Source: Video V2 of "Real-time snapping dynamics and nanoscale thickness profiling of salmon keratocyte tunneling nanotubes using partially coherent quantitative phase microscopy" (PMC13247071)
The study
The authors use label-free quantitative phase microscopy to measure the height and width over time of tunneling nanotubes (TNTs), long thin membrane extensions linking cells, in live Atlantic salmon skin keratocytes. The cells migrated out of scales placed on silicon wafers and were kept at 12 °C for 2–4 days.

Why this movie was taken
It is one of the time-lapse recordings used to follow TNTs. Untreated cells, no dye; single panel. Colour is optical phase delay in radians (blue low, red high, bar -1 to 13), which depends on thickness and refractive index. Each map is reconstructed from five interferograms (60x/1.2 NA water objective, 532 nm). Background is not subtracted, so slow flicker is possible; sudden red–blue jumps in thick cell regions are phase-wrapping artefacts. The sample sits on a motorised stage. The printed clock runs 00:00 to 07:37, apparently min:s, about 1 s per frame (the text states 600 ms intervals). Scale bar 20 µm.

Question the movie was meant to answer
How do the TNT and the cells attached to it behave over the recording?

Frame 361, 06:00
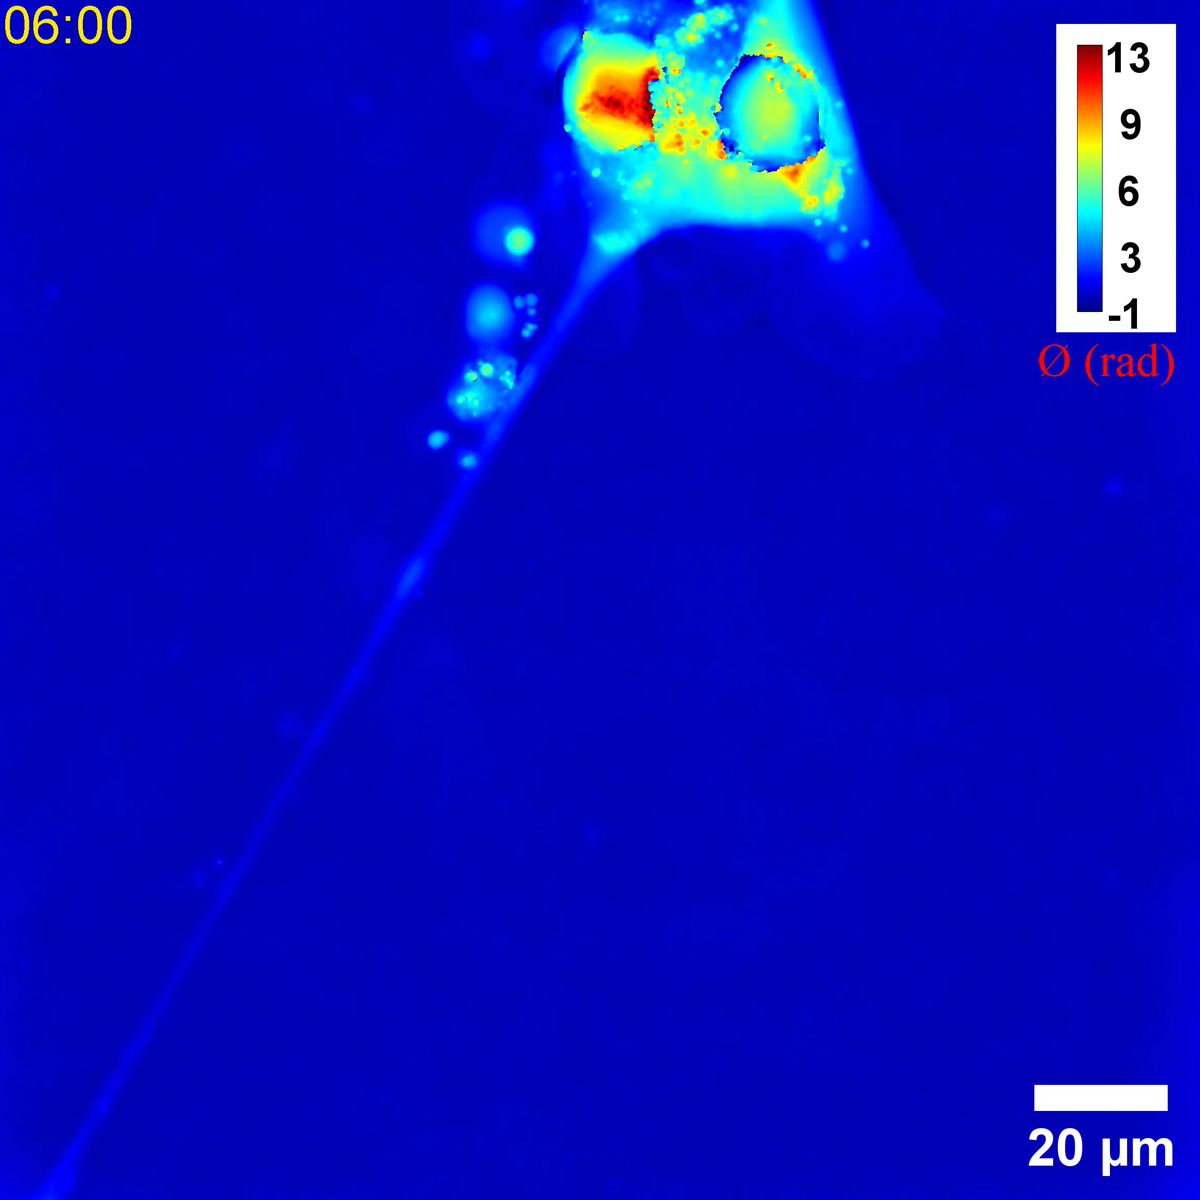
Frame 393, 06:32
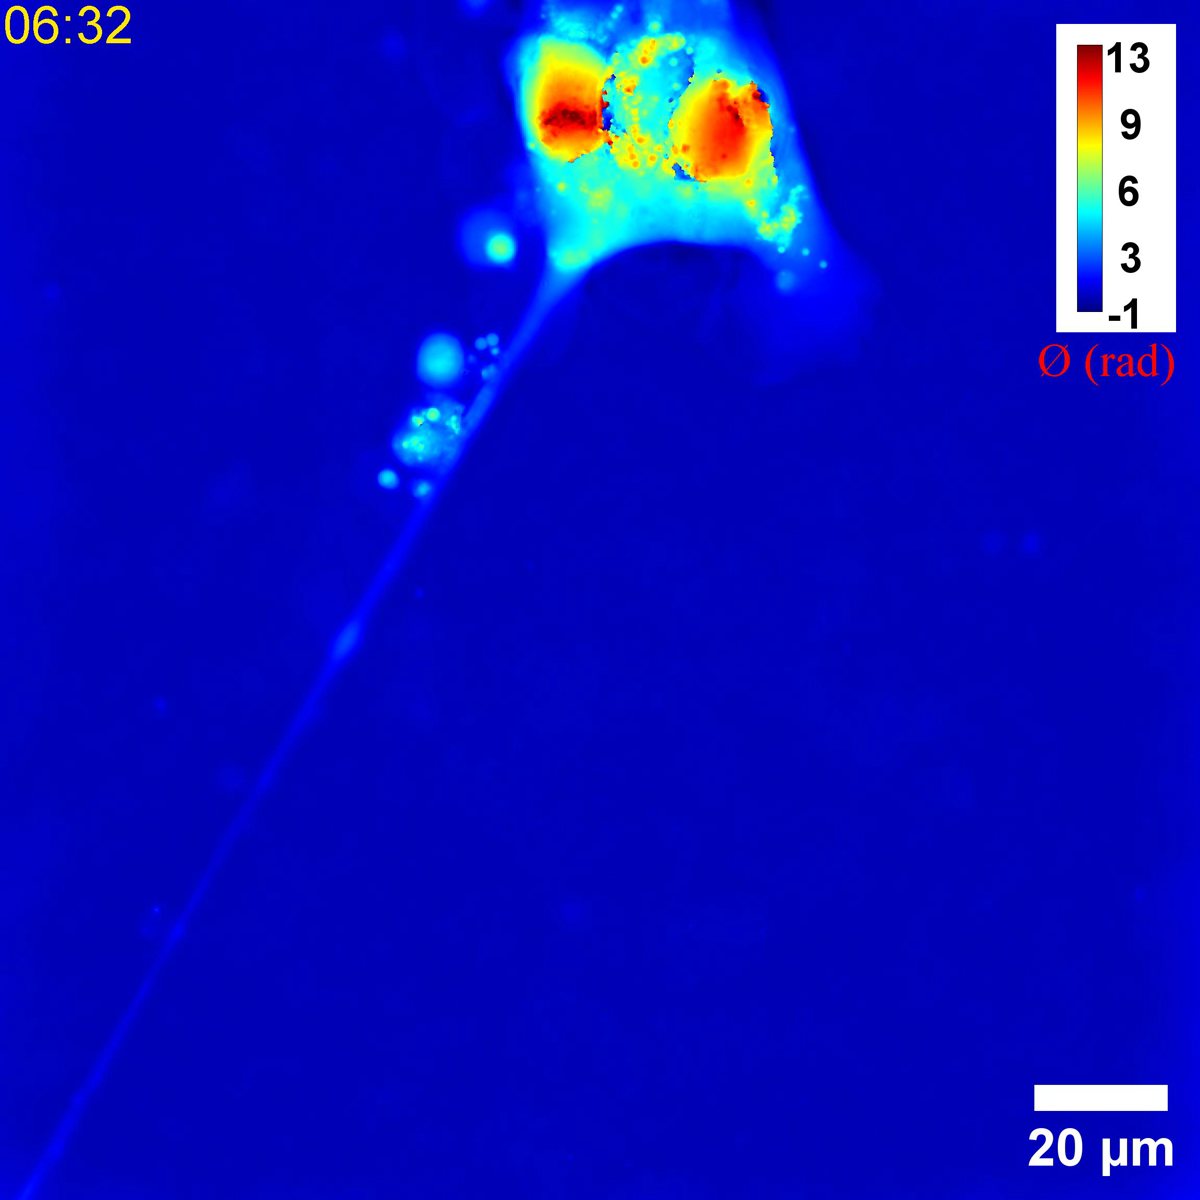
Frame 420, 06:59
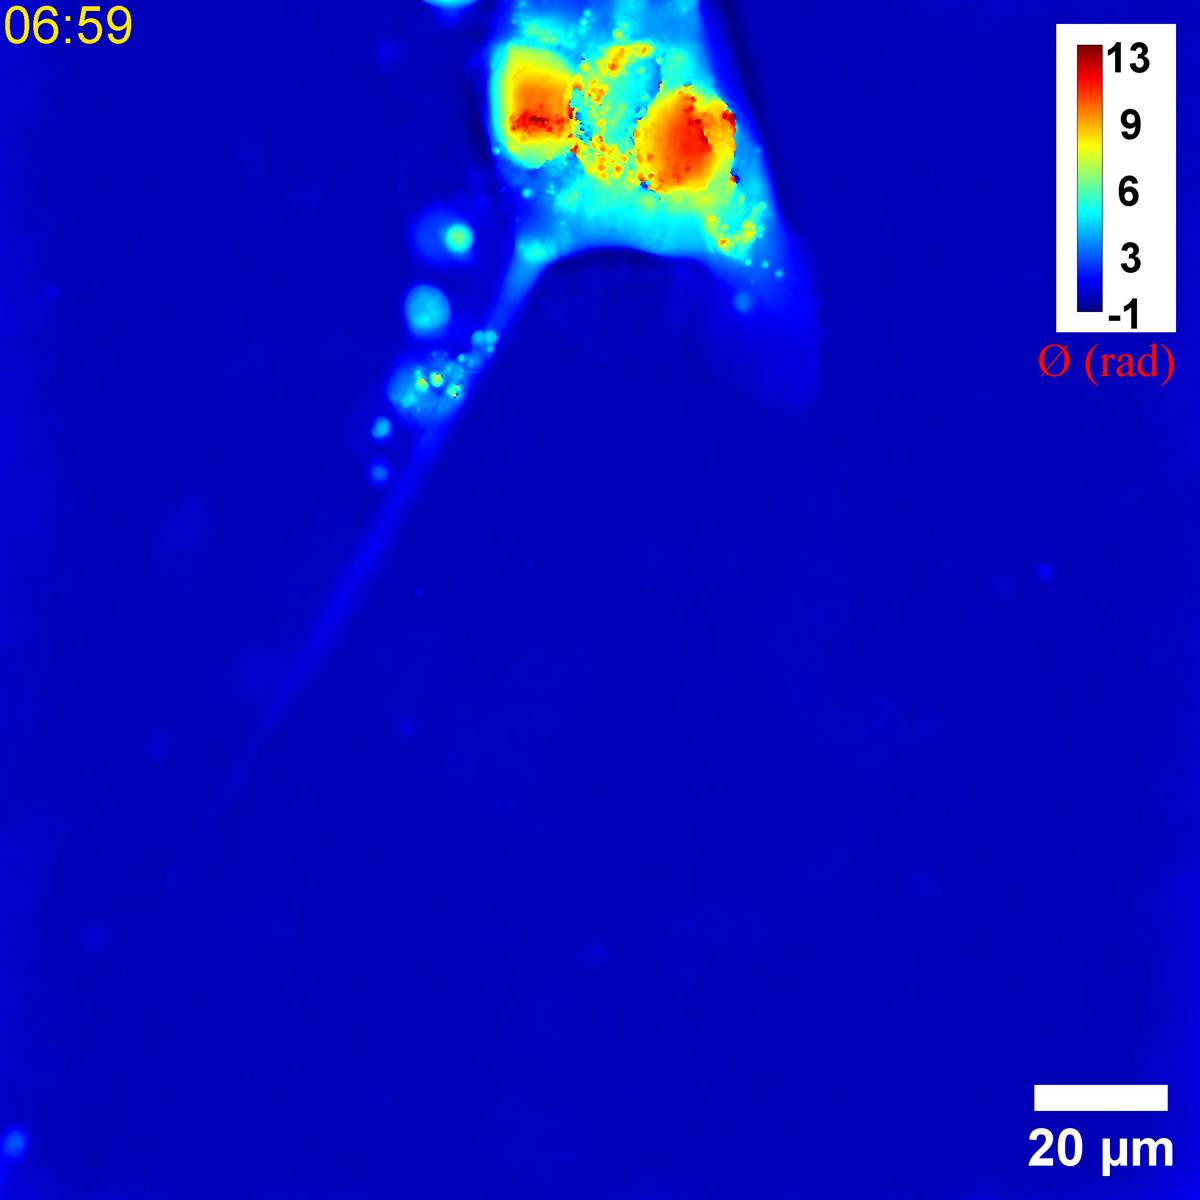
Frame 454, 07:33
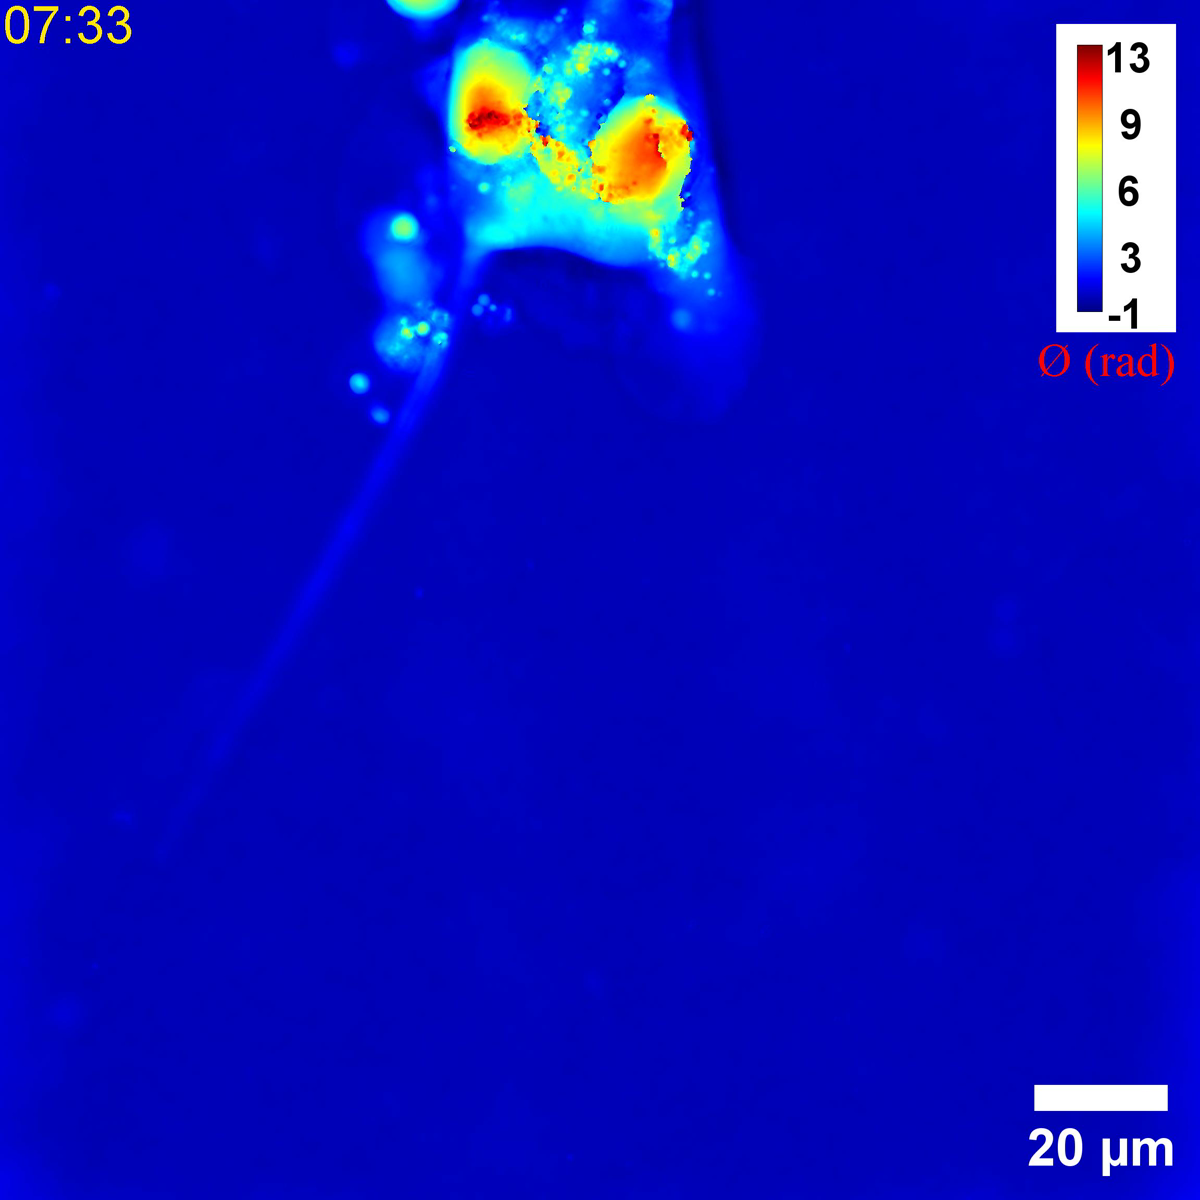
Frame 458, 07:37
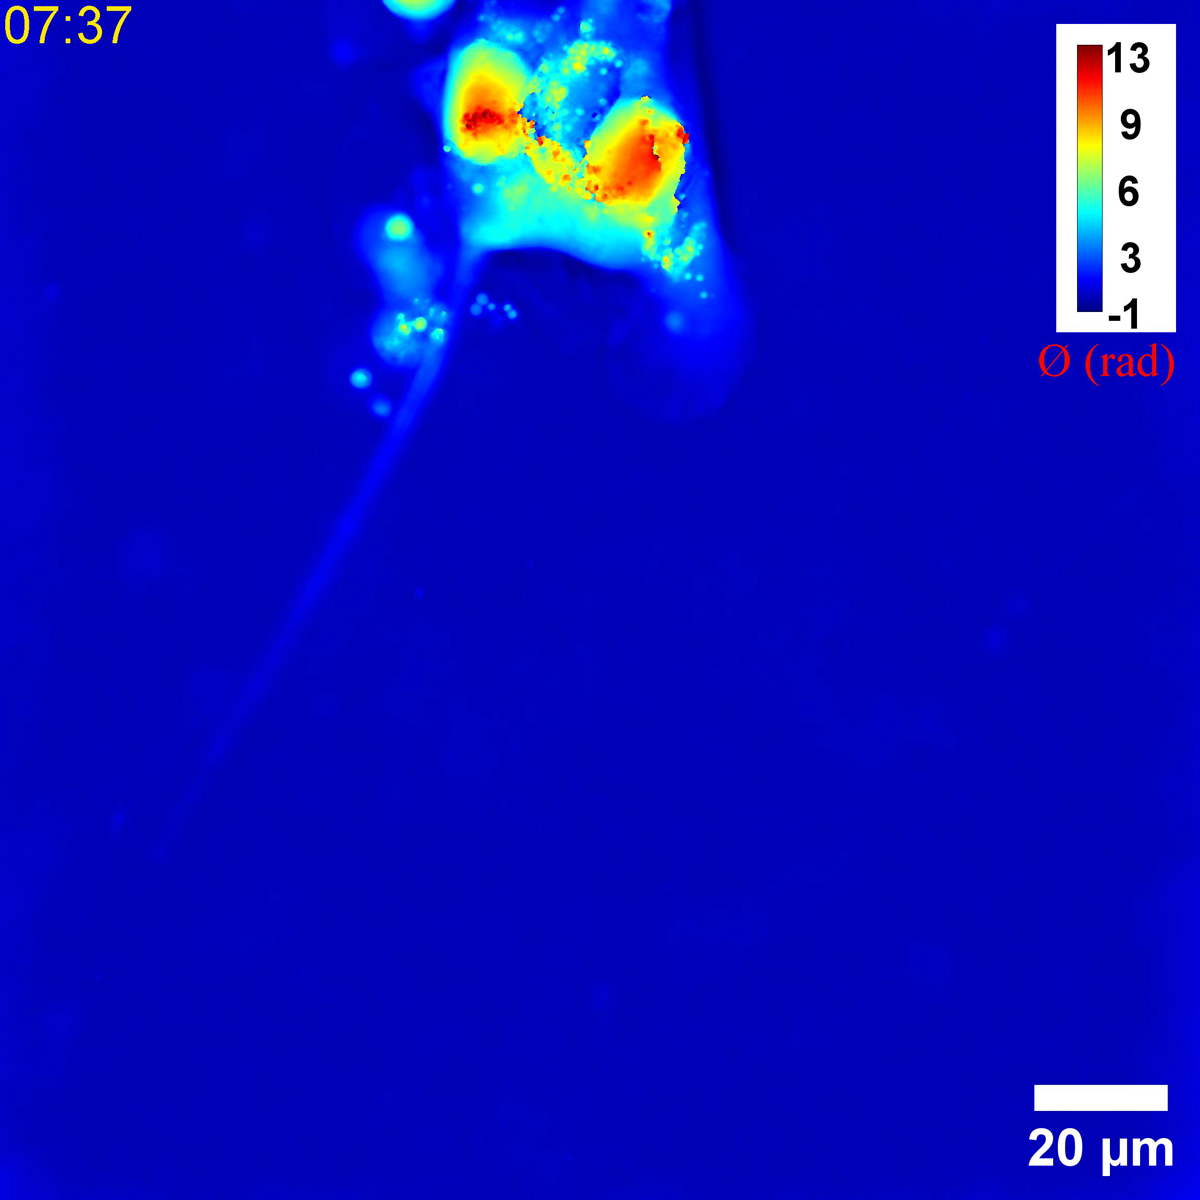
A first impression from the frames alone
The surviving far tube is longer than the foot-to-swelling distance before the break, so the connection may be two overlapping strands that slid apart. Seen: the swelling is about 70 µm from the far foot at 06:44 and about 80 µm at 06:49. It then leaves with the near part, with no tube visible behind it. Yet the tube left on the far side reaches about 95-100 µm from the foot and was displaced only a few µm. A single strand broken between foot and swelling could not leave a stub reaching past the swelling's earlier position unless it stretched and stayed stretched. Inference: a far strand and a near strand may have overlapped, with the swelling as the tip of the near strand. It would have slid along the far strand (40 to 80 µm from the foot) until the contact gave way. This would explain together the sliding swelling, the fixed marks around it, its earlier shift from the side of the tube onto its line, the unequal recoil and the lasting stub. It changes my earlier reading of a simple break. In other cells, nanotube connections can be bundles of thinner tubes or paired filopodia, so the idea is plausible.

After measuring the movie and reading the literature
Moving swelling trails a thread, then nanotube snaps
In one recorded break, a swelling on a thin bridge between fish skin cells ran about 29 micrometres in four seconds with a thread still joining it to the far cell, and the bridge then parted beside it, which explains the long leftover piece without showing that two strands had overlapped.

The two-strand reading is not supported, but it is not excluded, and the tests that could settle it (two membrane dyes, electron microscopy, faster raw data) cannot be run on this movie. All that follows concerns one break of one tube.

The piece left on the upper cell was indeed longer than the foot-to-swelling distance a few seconds earlier. In frame 410 the swelling was about 78 µm from the upper foot; the stub later ended at about 109 µm. The skipped frames explain this. From 411 to 415 the swelling ran to the near side at about 7 µm/s, reaching about 110 µm, with tube visible behind it in 5 of 5 frames. The gap opened beside it by 416. The claim that no tube was visible behind the swelling is wrong.

The movement looks like a pull. A near-side mark moved 26 µm with the swelling; debris on the upper tube was dragged 3.7 µm the same way and then recoiled, while the upper cell hardly moved. Phase shifted from the swelling and the tube ahead to the tube behind. My reading, an inference at about 70%, is that thin tube was drawn out at the swelling until it failed.

Two measurements speak against overlap. The would-be overlap carried no extra phase before the break, 0.752±0.015 against 0.767±0.023 rad·µm beyond the stub's end, although the stub alone later carried 0.222. And in frames 300-410 the swelling moved relative to near-side marks, which a rigid near strand should have carried along; it also lost phase in 400-410 instead of gathering it.

Several measurements go against my reading or fail to decide. Marks behind the swelling were almost still once visible. The tube ahead lost half its phase while shortening little, and the conserved total would hold under slip too. Phase at fixed places was lower after the swelling had passed. Phase beyond the swelling's old position fell when the near part left, so one of the first reader's refuting conditions was not met. I keep slip at 15%.

None of 4 ruptures in the 5 other movies showed a stub left by a passing swelling, though two were only sampled. Figs 3-6 and the text read report rupture and local height, not this sequence; the picture of Fig. S1 could not be seen. Bundled neuronal nanotubes are known from the one outside paper opened. What remains is a clear single example, of modest interest.

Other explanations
Two overlapping strands, swelling as tip of the near strand (about 15%). For: near-still marks behind the swelling; phase lost ahead of it; phase lower after the swelling passed; break beside the swelling. The first reader's second refuting condition did not occur: phase beyond the swelling's old position did fall when the near part left (0.752 to 0.222). The first condition cannot be judged: tube visible behind the swelling grew by about 29 µm, but movie marks do not tell pulling out from uncovering. Against: the sum rule failed, with no extra phase in the would-be overlap (0.752 against 0.767), so the near strand would have to be thinner there by just the right amount; in 300-410 the swelling moved relative to near-side marks that a rigid near strand should carry with it; a tip gathering its own strand should grow, but swelling phase fell 36.5 to 28.4 over 400-410.
Swelling as cargo on a bundle of several tubes, some breaking (about 10%): not resolvable; a remnant in MOESM5 frame 160 looks doubled, possibly motion between phase steps.
Imaging fault, including stage jump or motion between phase steps (about 5%): neighbours do not jump, but blur could lower the phase read in frames 412-416.

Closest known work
PMC6341166 is the only outside paper opened (passages): cryo-EM of neuronal TNTs, most being bundles of thinner tubes (2-11) held by threads with N-cadherin, some with tips from opposite directions. Same: the structural basis of the overlap idea. What is left as new is only the live sequence in one salmon-cell tube: swelling runs, thread behind it, break beside it, stub stays. That sequence does not show a bundle.
Abstracts only, not opened: PMC6334941 (theory of solid bodies moving in membrane tethers), PMC8832490 (lipid tubes tens of µm long pulled from vesicles and cells), PMC11900186 (tension-driven bulging of retraction fibres), PMC13237313 (review of TNT formation). No paper with the same break was found in five title-and-abstract searches, which is not exhaustive.

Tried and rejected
Fixed end of a hidden strand at 90.5 µm: seen in 412-413, but the edge moved with the near-side mark in 414-415. Stage jump: not seen in tracking. Uniform elastic stretch: does not fit near-still marks and a stub that keeps its length. Automatic swelling positions in the long registered kymograph jumped between features and were not used; 300-410 was read from the kymograph picture. Debris tracking after frame 417 is poor (r 0.54 by 419) and not used. The saturated contact sheet was not used. A blurred particle beyond the stub tip is not part of the tube.

